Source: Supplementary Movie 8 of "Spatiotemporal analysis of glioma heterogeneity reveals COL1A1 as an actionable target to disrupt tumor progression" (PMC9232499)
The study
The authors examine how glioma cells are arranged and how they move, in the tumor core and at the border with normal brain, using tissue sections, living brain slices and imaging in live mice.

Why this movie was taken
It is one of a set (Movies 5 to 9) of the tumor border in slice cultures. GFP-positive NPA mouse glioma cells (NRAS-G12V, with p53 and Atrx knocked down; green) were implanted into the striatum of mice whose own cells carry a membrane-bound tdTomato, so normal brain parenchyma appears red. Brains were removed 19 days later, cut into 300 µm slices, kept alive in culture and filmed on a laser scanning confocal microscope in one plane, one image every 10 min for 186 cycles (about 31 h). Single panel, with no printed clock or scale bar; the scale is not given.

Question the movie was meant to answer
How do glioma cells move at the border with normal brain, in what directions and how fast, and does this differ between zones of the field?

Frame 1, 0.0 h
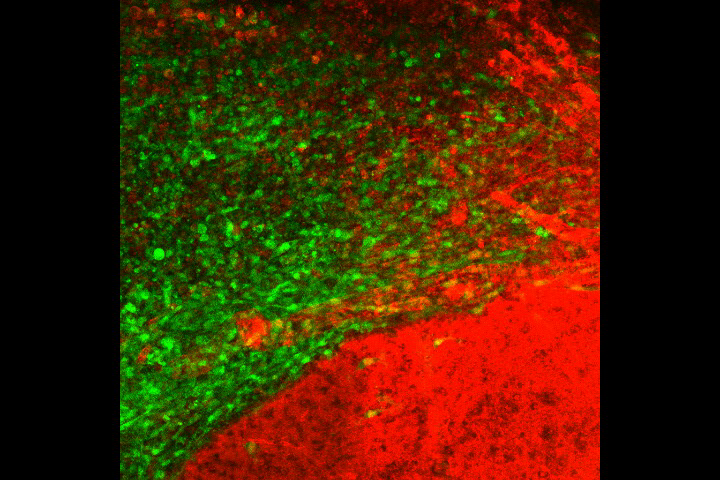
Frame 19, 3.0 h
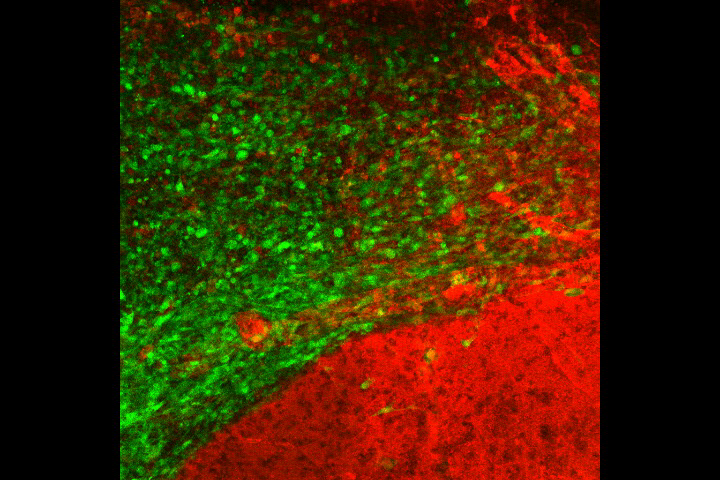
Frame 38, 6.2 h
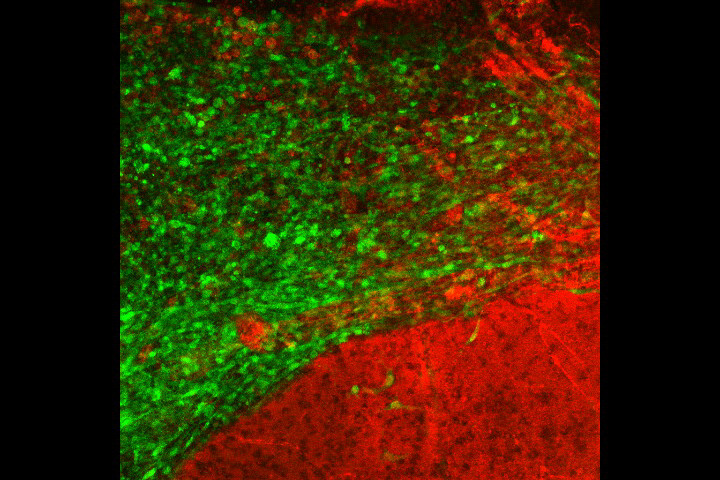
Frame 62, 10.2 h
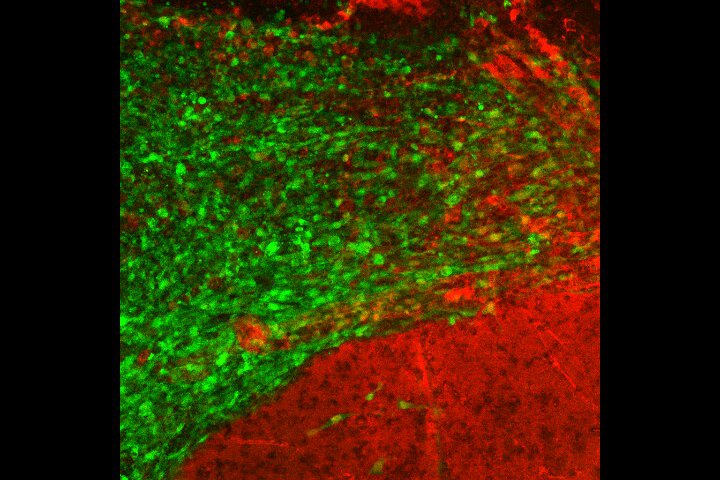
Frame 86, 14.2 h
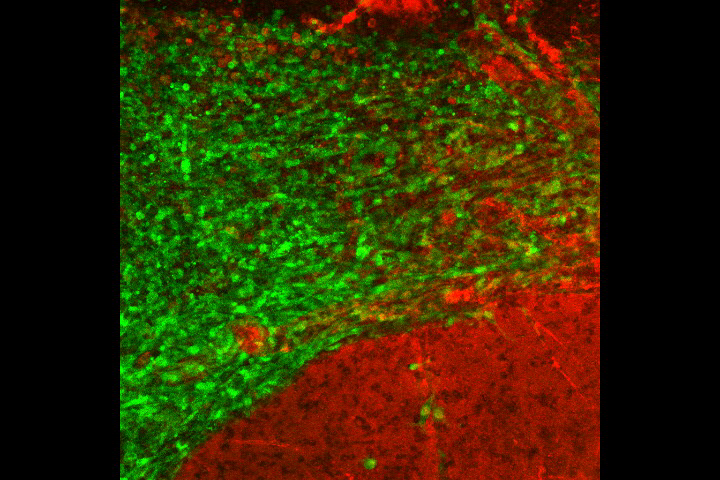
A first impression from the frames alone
The border holds against the neuropil but GFP builds up among host bundles at the other end. Seen: the sharp front keeps its place for 31 h, while the far upper mixed zone, with strong tdTomato strands and little GFP at 0 h, contains many elongated GFP cells lying along those strands by about 13-30 h. Inference: the host tissue type may set permissiveness, with bundles (probably white matter or vessels) open to infiltration and the dotted neuropil resistant to collective entry. The stationary front may also trace an anatomical interface rather than a property of the tumor. tdTomato fading and focal drift could exaggerate the gain.

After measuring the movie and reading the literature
Bundle zone gains no more than bundle-free tumor
In one filmed brain slice the tumor edge stays put for 31 hours while tumor signal rises among strands of normal tissue at the far end, but two strand-free areas at the same image height gain at least as much signal in absolute terms, so the movie does not show that the strands are a preferred way in.

First, what could not be tested: no z-stack, stain or reliable tracks exist for this movie, so whether cells migrated into the strand zone, and what the strands are, stays open. Everything below rests on one slice.

The observation holds. The tumor edge against dotted neuropil has a median shift under 4 px over 31 h on twelve normals, though single normals are noisy and the right-hand two or three creep outward. Isolated cells do live and move beyond it, and the paper tracks them as zone B. In the strand zone all 16 of 16 tiles gain GFP, and green texture turns from 22 to about 33 degrees, the direction of the red strands, while strand-free tissue in the same rows stays near -5 degrees. Green is slightly anticorrelated with red, so cells lie beside the strands.

The inference, that strands are the permissive tissue, fails its nearest control. Two strand-free zones at the same height both gain more in absolute terms (46.3 and 40.6 against 29.8 grey levels), and new blobs per area are about equal (0.55 and 0.45 against 0.53). One result goes the other way: as a ratio the strand zone beats one control (2.75 against 2.05) and ties with the other (2.64). The controls start with more tumor cells, so neither measure is decisive. Tracks run both ways, 70 down and 50 up the axis, but break often. An earlier claim that a single cell could be followed along a strand did not survive tracking and is withdrawn.

Imaging contributes an unknown share. Green rises even in neuropil and red bleaches. Red rises in half or more of the strand-free tiles, suggesting tissue entering the plane there, but in only 2 of 16 strand tiles, so focus is not shown to explain the strand zone.

Repeats: none of four movies is an independent repeat. Movie 7, which seems to show a second sharp front, registers onto Movie 8 at r up to 0.95 and is the same slice. Movie 5 has cells around a vessel from the start and strands in neuropil; Movie 9 has no sharp front (viewed only).

The paper pools the strand end into one zone and plots no front position. Migration along striatal axon bundles is already published, as are dynamic borders without net advance, and another slice study found no preference for white matter. What remains is local alignment beside a mostly static edge, in one field.

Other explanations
1) Strands are permissive and cause selective net entry (about 20%). For: 16/16 tiles gain, cells align, and the ratio exceeds one control. Against: absolute gain and added blobs no greater than controls; 70 tracks down against 50 up the axis with mean +0.3 px/h and births mostly interior (157 against 55 at edges), though the tracker breaks tracks; GFP cells already present at 0 h.
2) Mainly bleaching, brightness and focus (about 15%). For: green rises even in neuropil, red rises in bundle-free tiles. Against: contrast-normalised blobs still rise and red behaves normally in most bundle tiles.
3) Why the front holds, an anatomical interface or a property of this tumor edge: not testable here, no stain or atlas. Whether the strands are axon bundles or vessels is unknown.

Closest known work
PMC6503361 (opened, passages), nearest: human glioma stem cells in mouse striatal slices migrate along axon bundles by time-lapse, helically in cleared brain. Same: glioma cells follow striatal strands. Differs: human line, neurofilament stain, 3D tracking, no fixed front beside it. Left as new here: only that alignment to strands and a static edge occur in one field of one NPA slice.
PMC6375955 (opened, passages): well-defined borders in vivo are dynamic with near-zero net advance. Differs: not tied to host tissue.
PMC6818150 (opened, passages): U251 in slices follow vessels, not white-matter tracts, and are about 2-fold more motile in gray matter; against a permissive-white-matter reading.
PMC9232499 (opened): source.

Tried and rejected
Withdrawn: the claim that one cell slides along a strand at 4-5 px/h, read by eye from a kymograph; following its peak failed, staying at the line start. Mask-based front segmentation failed and column thresholds jumped; replaced by normals, still noisy. Tracks break often, so birth position and net flow are weak. First match of Movie 7 was edge-limited (r 0.66), redone. Scale not given, so px are used.

